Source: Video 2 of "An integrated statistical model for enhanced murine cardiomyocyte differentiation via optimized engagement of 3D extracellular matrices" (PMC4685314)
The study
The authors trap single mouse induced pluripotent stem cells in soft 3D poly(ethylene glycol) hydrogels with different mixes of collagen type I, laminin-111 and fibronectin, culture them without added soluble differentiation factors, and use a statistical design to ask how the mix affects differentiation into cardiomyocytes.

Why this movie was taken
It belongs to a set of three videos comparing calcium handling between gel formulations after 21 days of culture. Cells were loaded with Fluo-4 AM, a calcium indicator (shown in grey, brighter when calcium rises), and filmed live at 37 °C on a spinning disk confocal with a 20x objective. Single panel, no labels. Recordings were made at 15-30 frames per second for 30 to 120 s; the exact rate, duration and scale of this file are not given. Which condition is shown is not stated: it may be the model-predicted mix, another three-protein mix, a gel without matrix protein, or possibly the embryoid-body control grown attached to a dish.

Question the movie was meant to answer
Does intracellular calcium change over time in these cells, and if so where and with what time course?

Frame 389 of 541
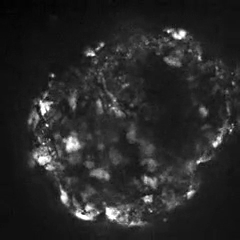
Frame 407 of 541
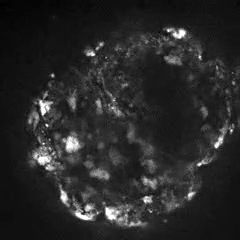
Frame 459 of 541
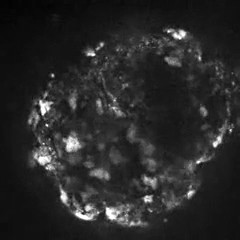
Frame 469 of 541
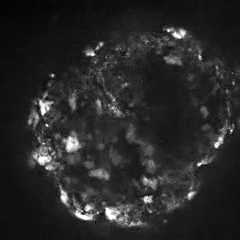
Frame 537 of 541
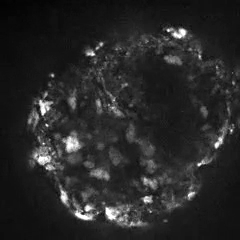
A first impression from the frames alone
The far patch misses three beats in a row, too long a failure for its own refractory period. The notes record this patch dark at notch beats 440, 445 and 449 and flashing again later in the same fast run. In slow rhythm it answers beats 10-13 frames apart. If it last fired at 435, it had already rested about 10 and 14 frames by the second and third missed beats, so refractoriness of the patch alone should have allowed a response. Recovery then came while the notch was still beating fast, and earlier fast runs conducted 1:1. This weakens the explanation in note 14 that fast beats simply left too little recovery time. Inference: the failing link may be intermediate tissue that each impulse partly enters and leaves refractory (concealed conduction), or a weak gap-junction bridge that recovers as action potentials shorten with rate. The run followed a 15-frame pause and then a shorter 7-frame interval, a long-short sequence known in heart tissue to favour transient block.

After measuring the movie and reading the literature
One heart-like cell skips three beats then resumes
In a beating ball of stem-cell-derived tissue, one cell-sized spot that answered 61 of 64 beats stayed dark for three fast beats in a row and then resumed at full strength, although it had often followed equally fast beats before.

What cannot be tested comes first: there is one episode, no voltage signal and no map of the connecting tissue, so the cause is inference.

The colony beats from a large group of cells around a notch, sometimes slowly, sometimes in fast runs. The first reader claimed that tissue across the cavity missed three fast beats in a row. It did. Of 64 notch beats the far spot answered 61; the absences are 440, 445 and 449. Its rises there were -3.2, -0.7 and +1.1 grey levels, against at least 6.3 at conducted beats and up to 1.2 between beats. It fired at 428 and 436 and returned at full size at 454-455.

This is not an imaging fault. Bright objects on either side moved as usual at the missed beats, the spot's baseline sank as in a resting cell, and frames were not repeated.

The reasoning about recovery holds. The spot had followed 21 of 60 intervals of five frames or less, yet failed after about nine and thirteen frames. Its usual recovery time cannot explain the second and third failures.

The mechanism is less secure. Failure was confined to about one cell's area in the upper right of the field. Across the whole field no other site lost one run of three beats, though one noisy rim site was low at two of them. No intermediate bridge was seen to fail. Against a purely local event, remote tissue was mildly weaker at all three misses (mean z -0.4 to -1.2), but two conducted fast beats were as weak. I favour transient loss of capture of one weakly coupled cell (about 50%). Lost calcium release despite an electrical beat is the main rival. The 15-then-7-frame sequence occurs once, and its short beat conducted. No progressive delay was resolved.

One complication was missing from the note. The bright cap just beyond the spot is partly its own pacemaker. None of nine lone cap beats fired the spot. It fired at 444, just before the second miss; that might explain one failure, not three.

The episode did not repeat: S1 beats slowly and has no fast run to test, and S3 shows motion with little calcium signal, as its authors note. The figures and passages opened plot one site per gel and describe no such block; Supplementary Fig S4 was unavailable. Intermittent block at fast rates is known in paced human iPSC sheets, so this is a small new case of a known kind.

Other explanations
1. Calcium-release failure in a cell still electrically excited: about 20%. For: Fluo-4 does not report voltage; neighbourhood still moved. Against: transients before were normal (16.4, 14.1), full size on return; movement may be passive drag.
2. Concealed conduction or partial entry, including from the cap: about 15%. For: cap beat at 444, one frame before missed 445. Against: cap timing was ordinary before the first miss (437), no cap beat preceded the third, no intermediate site was seen failing. Subthreshold entry is invisible to this dye.
3. Weaker or altered activation wave across the colony in this window: about 10%, could combine with the main reading. For: mean remote z -0.97, -0.42, -1.19. Against: conducted beats 398 and 409 as weak; patch size does not track notch, right-wall or cavity-wall size over 23 conducted fast beats (r -0.03, -0.42, -0.07; bottom 0.33).
4. Long-short trigger: untestable. The 15-then-7 pair occurs once; the 7-frame beat conducted, and 11-7-5 and 10-7-5 sequences conducted.
5. Wenckebach-type delay: not seen at 1-frame resolution. Mean latency 0.46 (slow) and 0.47 (fast), sd 0.34; last conducted beat was late (1.02), but 0.95-1.01 elsewhere was followed by conduction.
6. Artefact of focus, drift or compression: under 5%.
7. Patch as its own oscillator pausing: small; 61 of 61 patch beats pair with the notch.

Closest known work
Nearest, opened in passages: PMC6610482. Human iPSC atrial sheets paced up to 7 Hz show intermittent regional, 2:1 and unidirectional block, attributed by the authors to mild source-sink mismatch and local dispersion of refractoriness. Same: intermittent failure at fast rates in stem-cell-derived heart tissue. Differs: paced, patterned, optical action-potential maps, regional. Left as new: one spontaneous three-beat loss at a single cell-sized site in a 3D mouse iPSC gel colony, with prior following at the same intervals.
PMC7641277 (opened in passages): mouse sinoatrial cells alternate firing and nonfiring episodes (about 16 s in wild type). Same: abrupt dropout and return. Differs: isolated pacemaker cells' own firing, far longer.
PMC9780451 (abstract only): dormant and differently paced cells in pacemaker tissue. 
PMC9665107 (Bychkov 2020): tried, not open.
PMC7594671 (abstract only): two consecutive blocked beats, organ scale.
Ten searches found no paper on the exact case; this is limited by title-and-abstract search.

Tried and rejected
Motion or focus loss. Duplicated frames. ROI choice (largest ROI separates poorly). Hidden small transients (none above null). Patch silent before 435 (fired at 428 and 436). Block of a wider region (not seen, but remote beats mildly weaker). Weak beats alone as cause (two equally weak beats conducted). Progressive delay. Cap driving the patch (0 of 9 lone cap beats). Patch as the published +++ trace (no match by eye). A check failed on a library argument; rerun in a check.

